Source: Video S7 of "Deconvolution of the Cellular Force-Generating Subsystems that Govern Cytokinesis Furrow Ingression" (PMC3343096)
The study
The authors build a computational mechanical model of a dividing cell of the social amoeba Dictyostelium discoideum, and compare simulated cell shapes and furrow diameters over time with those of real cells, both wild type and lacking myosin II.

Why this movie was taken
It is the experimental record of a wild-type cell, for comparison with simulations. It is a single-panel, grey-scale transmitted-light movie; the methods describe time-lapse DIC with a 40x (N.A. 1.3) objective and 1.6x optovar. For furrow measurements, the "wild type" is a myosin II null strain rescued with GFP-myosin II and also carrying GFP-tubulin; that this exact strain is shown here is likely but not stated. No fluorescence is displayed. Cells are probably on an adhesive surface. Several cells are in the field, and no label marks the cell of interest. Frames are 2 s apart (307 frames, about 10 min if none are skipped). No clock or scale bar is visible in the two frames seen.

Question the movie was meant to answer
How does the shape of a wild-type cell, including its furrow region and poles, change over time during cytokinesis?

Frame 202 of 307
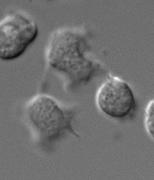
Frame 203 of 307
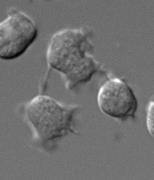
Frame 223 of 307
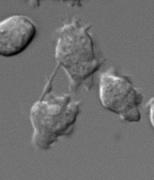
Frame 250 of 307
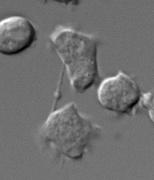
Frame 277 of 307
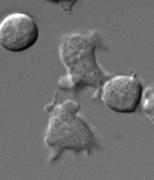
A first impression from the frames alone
The bridge swelling changes from spindle to side bulge to bead, then looks bulkier as the strand goes slack. The frames show a spindle-shaped swelling at 210-219, an off-axis bulge on one side of a straight strand at 223-237, a compact bead at 245-254, and a seemingly bulkier, offset bead against the lower daughter at 263-280. A tube under tension can gather fluid into a bead, which is established physics, but a one-sided bulge is not the simplest form of that. Growth while the span shortens would fit slack membrane and cytoplasm collecting there (inference). A bleb on the bridge or a cargo-filled remnant is also possible. The cited work reports no midbody in Dictyostelium, so the contents are unknown.

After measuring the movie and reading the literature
Bridge bead keeps its size but swaps sides
In one dividing amoeba, a small lump on the thin thread joining the daughters rounds up, leans to one side and then crosses to the other while staying nearly the same size, so it shows no sign of filling up as the thread slackens.

This is one bridge in one cell, in a single DIC plane. A second wild-type bridge, the depth of the bead and its contents could not be tested.

After furrowing, the two daughters stay joined by a fine strand with one lump nearer the lower cell. The first reader's series of shapes is there: spindle, right-hand bulge on a straight strand, compact bead, then an offset bead beside the lower daughter. A blurred patch marks the lump from about frame 172; the refocus at 202-203 sharpens it.

The proposed growth is not supported. Width stays at 8.6-9.1 px from 210 to 258, is 9.7±0.9 px just after the 258-259 focus jump, and 8.1±0.3 px at 276-284. Enlarging the images by 25% is clearly detected, and blur alone raises the outer width. Against me, edge spacing rises 6-7% at 259-275 and a mass proxy drifts up 15-30% by 238-252, within its scatter, so growth of 10-20% stays possible. The late bulk is best put down to refocus and the nearby cell. The rounding happened while the strand lengthened, from about 31 to 50 px; later length is hidden by a lobe.

The first reader missed that the bulge changes side. Its centre is 1.9 px right of the strand at 231-241, then 1.6, 1.1 and 0.1, and 1.0 px left at 256-258, with no focus jump in between. In the same frames the bare strand reads within 0.5 px of zero, a synthetic centred bead within 0.25 px, and off-centre synthetic beads read on the correct side. At 222-230 two choices of axis disagree, so I start at 231. By eye the bead stays left to 289.

The switch is seen; its cause is not. An eccentric lump carried round the strand by rolling or swinging is my preferred reading (about 50%). A hair at its shoulder changes side too, but about 15 frames earlier, which speaks against one rigid turn. Withdrawal of one bulge and growth of another, or a shift inside a soft bead, fit nearly as well.

The myosin II null movie has a short-lived, partly hidden bridge without such a bead, neither repeat nor control. The paper names a bridge-dwelling phase but does not model severing, and its panels from this movie end before these events. Beads on membrane tubes are known, as is dynamin A on the Dictyostelium bridge. What is left as new is the side switch in this one cell. Confocal stacks with membrane and tubulin markers would separate turning from re-bulging.

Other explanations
(1) Slack membrane and cytoplasm fill the bead (first reader): needs growth during shortening. Width returns to or below its start by 276-284, and rounding occurs during lengthening. For: width +12% at 259-267, but just after a focus jump; growth of 10-20% is not excluded. Strand length after 259 was not measured. About 10%.
(2) A bulge withdraws on the right while another forms on the left, or material shifts inside a soft bead: fits the offsets equally well, and the hair/bead mismatch favours it a little. One continuous object of similar size is slightly against it. Not excluded. About 28%.
(3) Axisymmetric tension or capillary beading alone: may explain the rounding, not the off-centre position or the switch (controls). About 5%.
(4) Focus, DIC shear or ruffle overlap alone: a ruffle does lie close at 222-233, but at 238-258 the bead stands clear and the synthetic centred bead shows no shift. As sole cause about 7%. For the late 'bulkier' look it is the leading account.
Contents (fluid, vesicle, microtubule remnant, attached debris) cannot be told.

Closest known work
Nearest opened: PMC7018976 (passages read), beaded membrane nanotubes: models ellipsoidal, cylindrical and unduloid beads and cites tension-driven pearling. Same: a bead on a thin tube between cells. Differs: theory, not cytokinesis, no side switch in the passages read.
PMC6721605 (passages read): Dictyostelium dynamins; dymA on the intercellular bridge, its loss gives longer bridges. Same structure; no bead dynamics in the passages read.
PMC9730121 (passages read): bridge tension, midbody and remnant in animal cells, traction-driven fission in Dictyostelium; no side-switching bulge in the passages read.
PMC7156592 (passages read): surface area rises about 20% in dividing Dictyostelium; no bridge bead.
PMC6562445 (passages read): surface-attached beads and cells move to the furrow, so attached debris on the bridge is possible.
PMC6334941 (search abstract only): solid cargo in membrane tubes.
Left as new: only the side switch of an eccentric bead of roughly constant size on one Dictyostelium bridge.

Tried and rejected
Excess-area measure: capped at 8 px and touching the lower cell, so only its strand length is used; its raw area, 45-75 px2, shows no clear trend. DIC first-moment mass proxy: drifts up 15-30% from 206-237 to 238-252, within scatter, then fails near the cell; its offset column is discarded. Automatic offset after 260 locked on to the cell and is discarded. The two-sided axis disagrees in sign at 222-230, so the offset claim starts at 231. Axis ends and bead centres were picked by hand; size is the median over 9 shifted centres.

